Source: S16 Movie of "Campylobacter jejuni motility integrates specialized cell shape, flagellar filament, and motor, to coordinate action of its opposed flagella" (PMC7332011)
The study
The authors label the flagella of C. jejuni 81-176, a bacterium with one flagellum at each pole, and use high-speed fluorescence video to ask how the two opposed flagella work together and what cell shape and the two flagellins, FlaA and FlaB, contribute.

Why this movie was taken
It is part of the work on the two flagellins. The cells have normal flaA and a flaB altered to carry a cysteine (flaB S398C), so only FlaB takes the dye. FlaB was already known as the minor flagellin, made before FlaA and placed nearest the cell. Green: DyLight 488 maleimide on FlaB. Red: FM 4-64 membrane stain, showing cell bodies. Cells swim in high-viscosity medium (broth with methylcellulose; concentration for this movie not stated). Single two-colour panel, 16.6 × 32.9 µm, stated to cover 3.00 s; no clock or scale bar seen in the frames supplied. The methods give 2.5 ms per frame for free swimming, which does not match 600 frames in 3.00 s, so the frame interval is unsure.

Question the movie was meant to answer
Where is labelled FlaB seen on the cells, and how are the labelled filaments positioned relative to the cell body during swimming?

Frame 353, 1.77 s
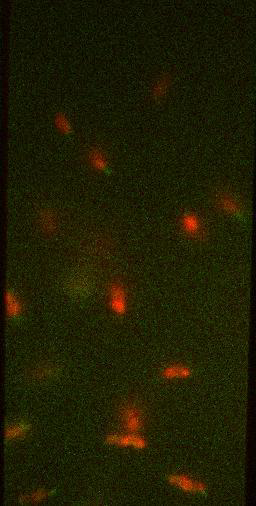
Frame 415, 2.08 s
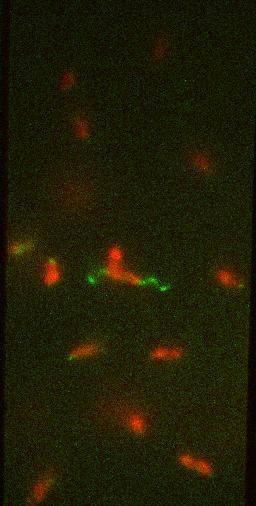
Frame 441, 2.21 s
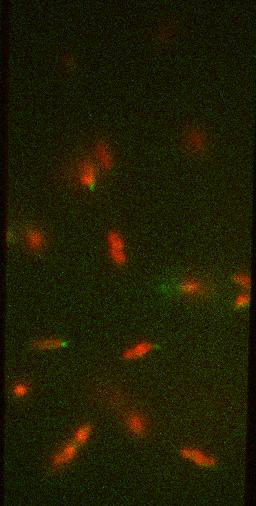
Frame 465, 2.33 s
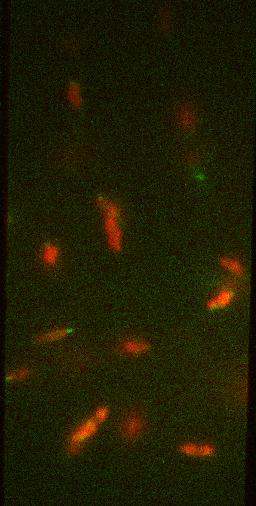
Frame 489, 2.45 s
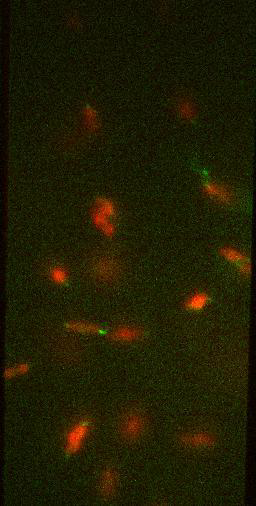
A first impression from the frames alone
A fast cell swims with long FlaB helices extended at both poles, the front one never folding back. Frames: wavy FlaB of nearly 2 µm projects ahead of the leading pole and a similar length trails. Both change shape while the cell covers about 11 µm in about 0.3 s by the labels. The dim cell at the start does much the same (about 11 µm in 0.38 s). Other cells in the field are far slower, so the extended front filament carries no obvious speed cost here. Inference: two filaments pushing outward should oppose each other, so the front one may be pulling with the opposite rotation, idling, or too short or weak to oppose. The front filament also differs in shape from the rear one at 1.97 and 2.06 s. This is a sustained third state beside wrapped and stalled. A dark FlaA end could still fold back unseen.

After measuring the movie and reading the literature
Swimming with both flagella held outward: already reported
A Campylobacter cell with unusually long FlaB-labelled flagella swims about 11 µm with one filament sticking out ahead and one behind; the paper shows this movie for that reason, and although the cell outpaces most others in view, at least two cells without long FlaB filaments are faster.

The tests that would decide the mechanism could not be run: FlaA is dark, the frame interval is disputed, and the front wave is sampled too close to its limit to give a rotation sense.

What is seen: most cells in this strain show FlaB as short stubs. Two cells that I tracked carry long FlaB at both poles, and both swim with one filament ahead and one behind. The main one moves about 11 µm in 53 frames; its front filament reaches about 1.9 µm ahead in projection and stays out while in focus. No frames are duplicated and neighbours do not drift with it.

Two details change. The rear filament spans only about 1.2 µm in projection and is steeper. And 'others far slower' holds for most cells but not all: among seven cells followed, the target is third at 3.3 px/frame, behind two cells without long FlaB at about 5 and ahead of four at 1.9 to 2.8, including the second both-extended cell at 2.3. With unknown wrapping state and depth, neither a cost nor its absence is shown. The paper's own counts in methylcellulose show unwrapped cells to be slower.

Is the front filament idle? In one window it oscillates at 0.47 cycles/frame while body and rear wobble at 0.37; in an earlier window front and body cannot be told apart. So probably it turns by itself, not certainly. At face value both waves run backwards along the cell, as if the front filament pulled. An outward wave at about 0.53 cycles/frame would look the same.

Absolute speeds depend on the frame interval. Fast S2 cells in 0.5% methylcellulose support 5 ms, giving 43 µm/s; the Methods' 2.5 ms and the slow S2 0% cells point the other way.

The paper's text was fetched early, before the measurements were complete. It reports the finding directly: S16 is cited to show that filaments with FlaB along their length tend not to wrap, leading to the argument that FlaB is stiffer, backed by all-FlaB cells and flow stretching. The unwrapped state is shown, counted and timed in Fig 1. The authors call the lack of cancellation a mystery and suggest unequal length or pitch; a reviewer raised opposite rotation and ΔcheY cells were the answer. Helicobacter suis has a slower extended/extended mode.

Verdict: a true, already published observation with an overstated speed comparison. The 'third state' is the paper's unwrapped state. The leading filament's rotation sense stays open and needs faster recording of long-FlaB cells, ideally with FlaA in a second colour.

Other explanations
(a) Front motor turns the other way and pulls. For: read without aliasing, phase rises along s on both filaments, so both waves run backwards along the cell, outward on the rear as a pusher should, and tip-to-base on the front. Against: 0.43-0.47 cycles/frame is almost at the sampling limit; an outward front wave at 0.53-0.57 fits equally and, at 5 ms, is about the 100 Hz the authors measured; frames 405-415 look like a standing wave. The authors report ΔcheY cells, which they treat as CCW-locked, also swim unwrapped in broth. About 15%.
(b) Both push, with unequal length or helix shape, so the rear wins: the authors' speculation. For: projected front and rear shapes differ. Against: contour lengths and dark FlaA ends not measured, and the front looks longer, not shorter. About 50%.
(c) Idle or paralysed front filament carried by the body. Against: 0.47 versus 0.37 for the body at frames 405-426. For: at frames 386-400 front and body are not distinguishable. About 15%.
(d) Only the base extends; a dark FlaA end folds back or lies elsewhere. Not testable with this label. Against: visible FlaB already reaches about 1.9 µm, like the 1.7 µm FlaA lengths the authors measured. About 20%.
(e) Drift or flow. Rejected: neighbours stay put.

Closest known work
PMC7332011 (source, opened): same movie, same unwrapped state, same puzzle. Left as new: only the speeds of a few cells and the oscillation frequencies of one.
PMC6158295 (Helicobacter suis, opened in passages): a bipolar species with an extended/extended mode, seen in broth and not in mucin, slower than extended/wrapped, interpreted as opposing thrust. It differs in having tufts and unlabelled flagella. Its introduction describes Magnetospirillum magneticum swimming with a leading parachute and lagging tuft.
PMC5711944 (Pseudomonas putida push, pull, coil) and PMC6299084 (Shewanella two-flagellin filaments): abstract openings only; related, single pole.

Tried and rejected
An automatic tracker gave false fast tracks by jumping between cells (two of the top tracks in a check, checked) and missed the target; its per-cell top values for the main movie were discarded, and named cells were followed with guided centroids (two of them overlaid on frames for checking). S2 values used for the frame interval come from the same kind of tracker and were not checked by eye. One phase analysis returned no output and was rerun. Rotation sense is not claimed: the front peak at frames 386-400 is no better than shuffled, and frames 405-415 look like a standing wave. Handedness cannot be read in this widefield movie.

